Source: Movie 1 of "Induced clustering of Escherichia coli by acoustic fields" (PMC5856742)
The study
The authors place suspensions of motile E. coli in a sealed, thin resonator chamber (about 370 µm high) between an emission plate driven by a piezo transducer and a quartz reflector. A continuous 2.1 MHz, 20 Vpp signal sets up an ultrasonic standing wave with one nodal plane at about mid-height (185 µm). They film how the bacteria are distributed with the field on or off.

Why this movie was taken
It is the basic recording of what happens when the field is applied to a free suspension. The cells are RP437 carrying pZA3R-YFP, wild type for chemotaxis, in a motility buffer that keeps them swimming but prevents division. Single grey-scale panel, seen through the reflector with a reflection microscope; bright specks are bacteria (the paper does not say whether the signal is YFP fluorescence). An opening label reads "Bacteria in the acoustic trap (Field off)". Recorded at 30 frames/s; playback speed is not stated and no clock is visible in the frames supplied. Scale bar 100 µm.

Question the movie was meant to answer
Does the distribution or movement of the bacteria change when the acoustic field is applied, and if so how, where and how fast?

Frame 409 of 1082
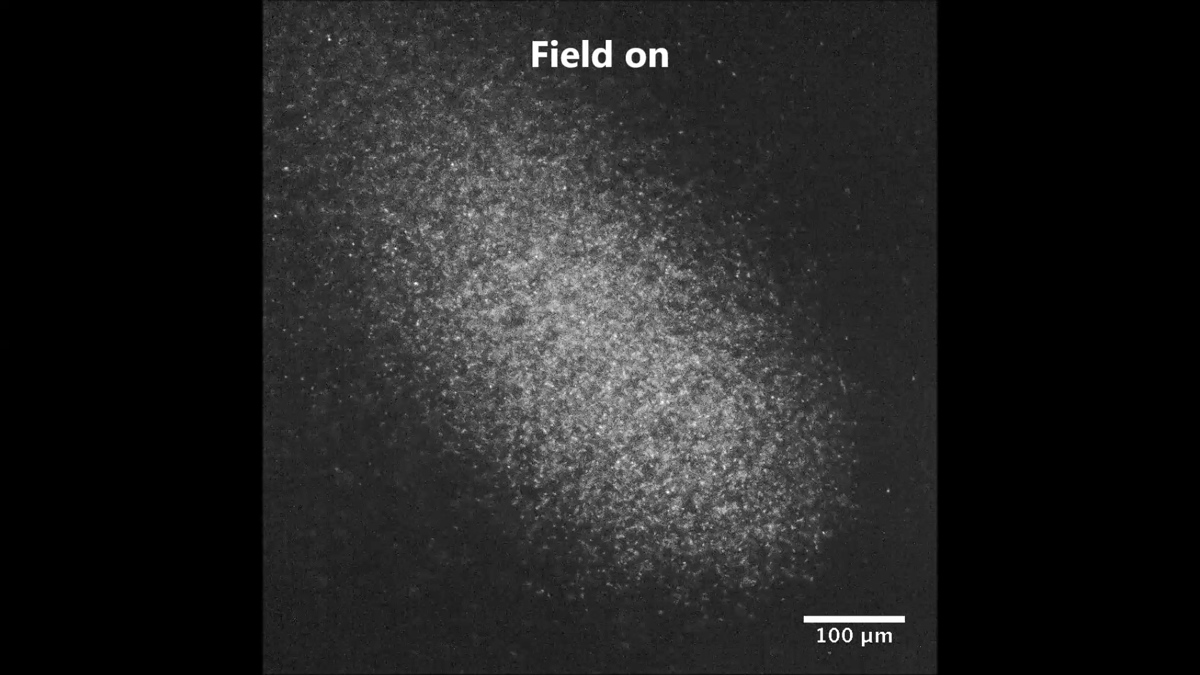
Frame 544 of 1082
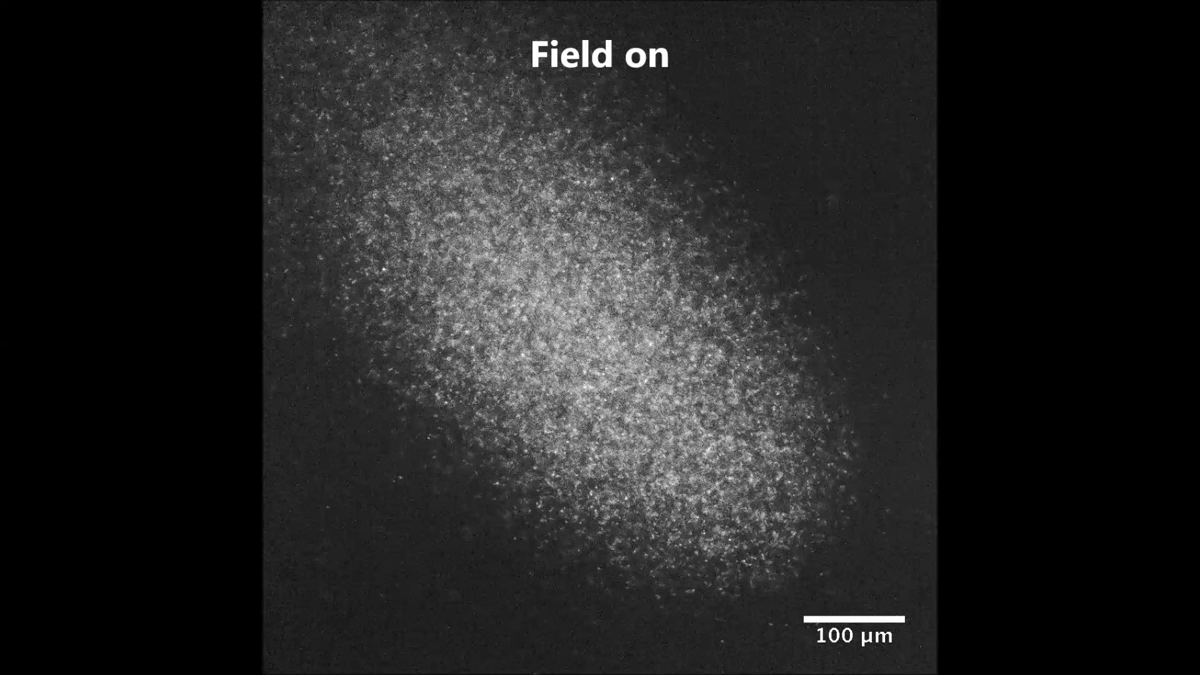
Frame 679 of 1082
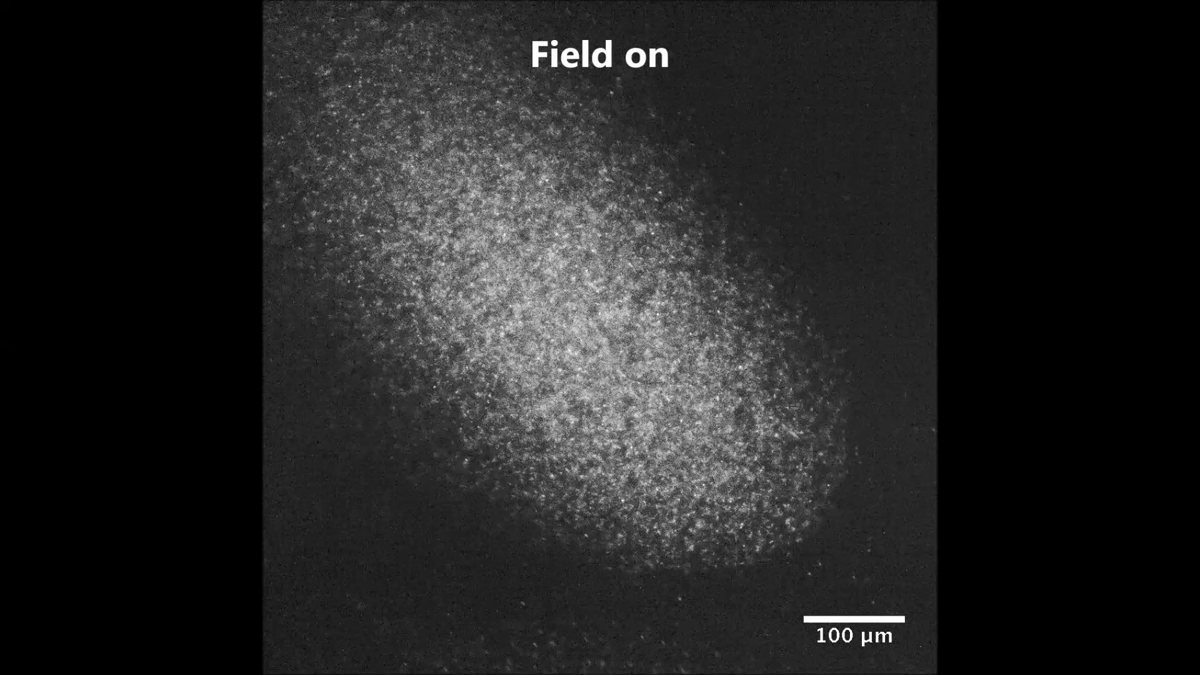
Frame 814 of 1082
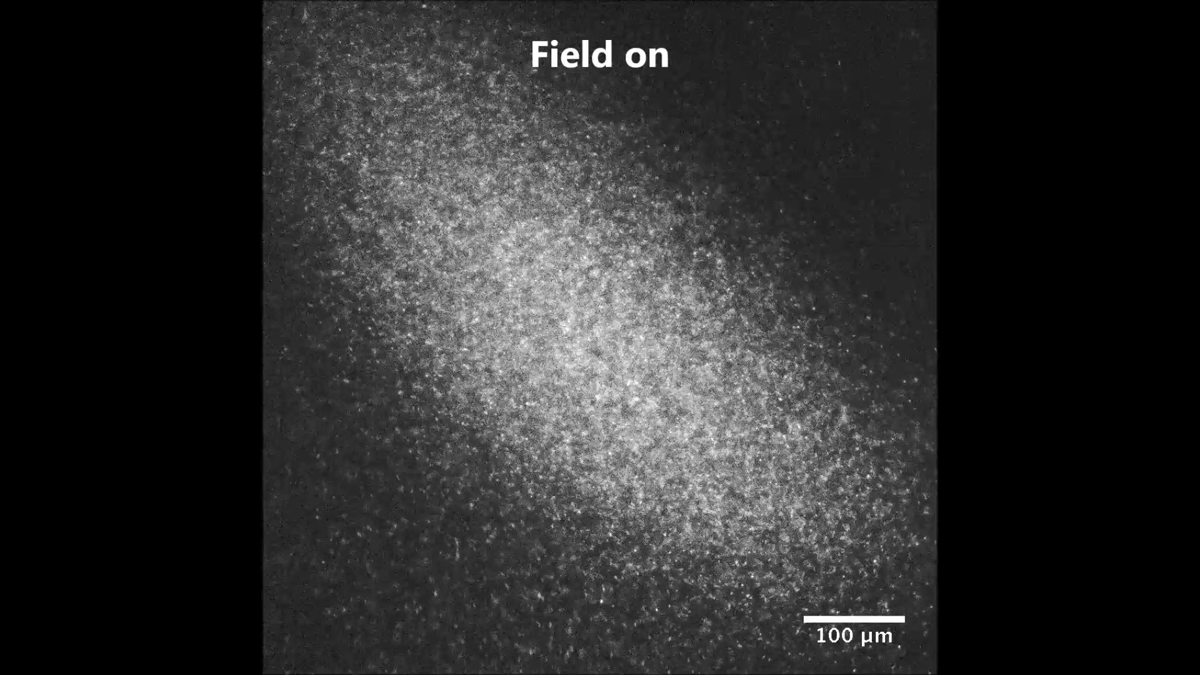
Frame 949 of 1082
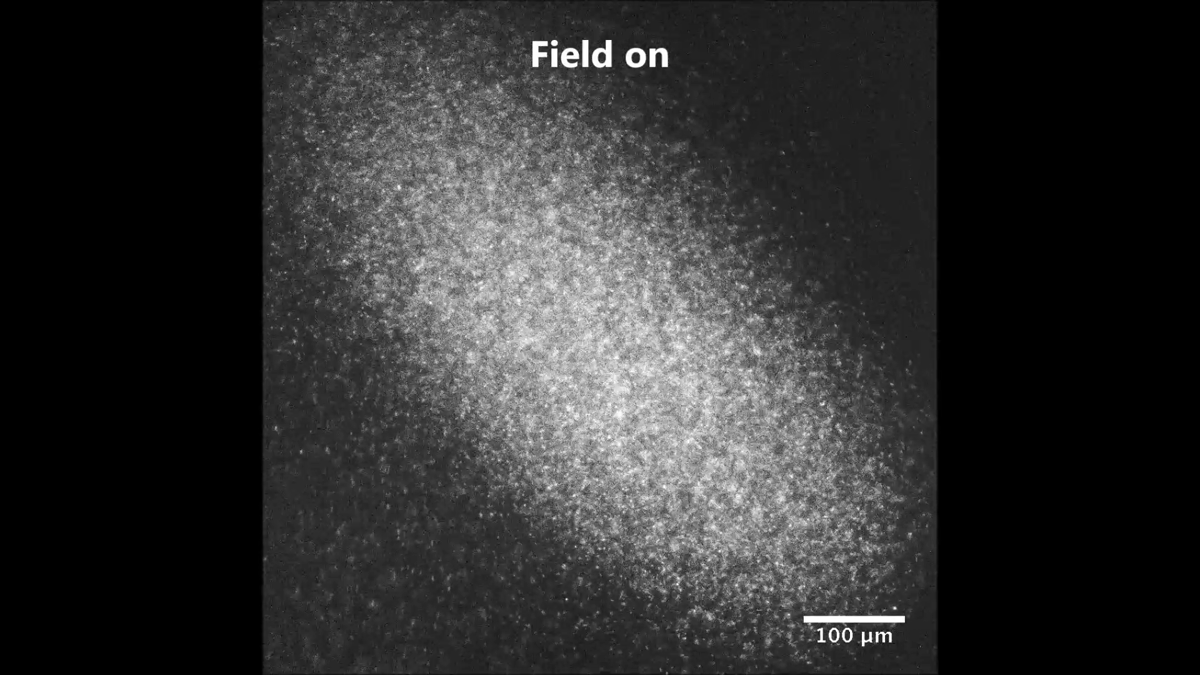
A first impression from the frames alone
Trapped swimmers stay a broad, centre-filled, internally mobile cloud with neither a compact core nor a rim pile-up. Seen: after gathering, the density is highest in the middle and fades toward diffuse margins; the crowd never contracts to a compact aggregate. Measured in earlier notes: fine pattern renewed within about 0.2 s, with individual spread about 17 µm/s per axis, close to the field-off value of about 13 µm/s. Known: radiation force on a bacterium is small, and swimmers in weak traps spread broadly while strong traps pile them at the edge. Inference: flagellar thrust may act as an effective pressure against a weak trap, with cells still running and tumbling inside it. Stirring by the flow and overlap in depth are live alternatives.

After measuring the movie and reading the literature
Sound-trapped bacteria keep moving throughout their cloud
In one E. coli cloud gathered by ultrasound, probably filmed in two movies, the dense middle stayed as mobile as the edge and close to free-swimming scatter, so it was not jammed as the paper says; but barely moving cells in a 3-hour cloud also formed a broad sheet, so breadth alone does not show that swimming holds such clouds open.

The decisive comparison, paralysed against swimming cells, does not exist in these movies, so what sets the cloud's width is untested. The mobility result also rests on one cloud: late Movie 1 and Movie 3 match in shape (correlation 0.987) and are probably the same one.

Within that limit the first reader's observation holds. The profile peaks at or beside the centre at 7 of 7 times, without a rim. One correction: it becomes flatter than a Gaussian, and as brightness doubles, peak and area each grow about 1.4-fold. Independent swimmers in a fixed harmonic trap would not do that.

The cells both swim and are carried. Under the field the crowd circulates in two loops, about 17 µm/s down the middle and faster back along the sides. When the field is cut in Movie 3 the loops fade, while scatter about the local flow stays at 13 µm/s per axis. A frozen texture carried by the measured flow gives only 3 µm/s in the core. The field-on values, 16 and 18.5, exceed what swimming plus steady flow gives, 14; that remainder is unexplained.

The paper says 87% of the cluster is jammed. Here the densest tiles moved at least as much as the margin in all five field-on windows, and no core tile fell below 6 µm/s. A hidden immobile layer carrying 10% of the texture would have been detected. Near-arrest does occur after about three hours: Movie 4's clump keeps 0.81 of its texture at 1 s, and its sheet diffuses at 0-0.6 µm2/s.

Does swimming hold the cloud open? On release the short-axis variance grows linearly, about 490 µm2/s, though leftover flow may inflate this. By inference the trap is weak, the regime in which Takatori et al. saw centre-peaked clouds. Against this, Movie 4's barely moving cells also form a broad sheet, wider than the frame. That cloud is older and fuller, hence not a matched control, but breadth alone cannot be read as swim pressure.

Cautions: Movie 1 joins different clips, display gamma is unknown, and Fig. 3's clock runs about four times slower than the movie's; stated swimming speeds favour 30 f/s. All five figures were viewed.

The profile and the swim-pressure idea are in the paper, and the physics is known from Janus particles. What is left is a modest correction: in this cloud the core was mobile, not jammed.

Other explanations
1. Flow alone renews the pattern. For: loops of tens of µm/s that vanish with the field. Against: steady flow gives 3.3 µm/s in the core and scatter persists after switch-off. Unsteady or vertical flow may supply the field-on excess. As main cause 0.07.
2. Trap shape, crowding or repulsion sets the width regardless of swimming. For: exponent and area rise with content; Movie 4's sheet, D 0-0.6 µm2/s, is wider than the frame. Against: Movie 4 is fuller, older and perhaps at another spot, so not matched; release widens the cloud at D about 490. As a large contributor 0.5, compatible with the best explanation.
3. Depth overlap fakes a mobile core: mobile cells above or below a jammed layer. For: thickness unknown. Against: an immobile or co-moving layer of 10% of the texture variance would have been detected. A jammed layer wholly out of focus is not excluded. 0.05.
4. Jammed core, the paper's reading. For: Movie 4's clump keeps 0.81 of its texture at 1 s. Against: Movies 1 and 3 above. For this cloud 0.05.
5. Wrong clock. Fig. 3's intervals fit Movie 1 only at about 0.146 s per frame, which would make free cells 2.5 µm/s per axis against the stated 24-26 µm/s; 30 f/s is favoured (inference). Core-margin comparisons do not depend on it; the comparison with Movie 4 does. Movie 4's D is Brownian-like at 30 f/s.

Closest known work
Nearest opened: PMC4792924 (Takatori 2016, keyword passages). Same: swimmers in an acoustic trap, centre peak when weak, rim peak when strong, release diffusivity, swim pressure. Differs: Janus particles, no detectable streaming, calibrated trap.
PMC5856742 (source, opened): see above.
Left as new: a measurement that the core of a briefly trapped E. coli cloud is as mobile as its margin while carried by two flow loops, contrary to the source's text.
Not opened: Nash 2010 (cited by both papers); PMC12541401, PMC11929451 and PMC5539529, search openings only.

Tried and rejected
Single large tiles gave scattered values (1.6-18.6 µm/s), including 1.6 and 4.1 in Movie 3's core after release, against the later 13; the width-growth fit there rested on late, weak lags, so 60-µm tiles with medians and bootstrap ranges replaced it. Movie 2's core motion: not measurable. Movie 3's long axis is clipped by the frame. Movie 4's clump D of 1.5 was not used because it is near saturation. Brightness was not converted to cell number. No voltage series, motA or cheY cells exist here.

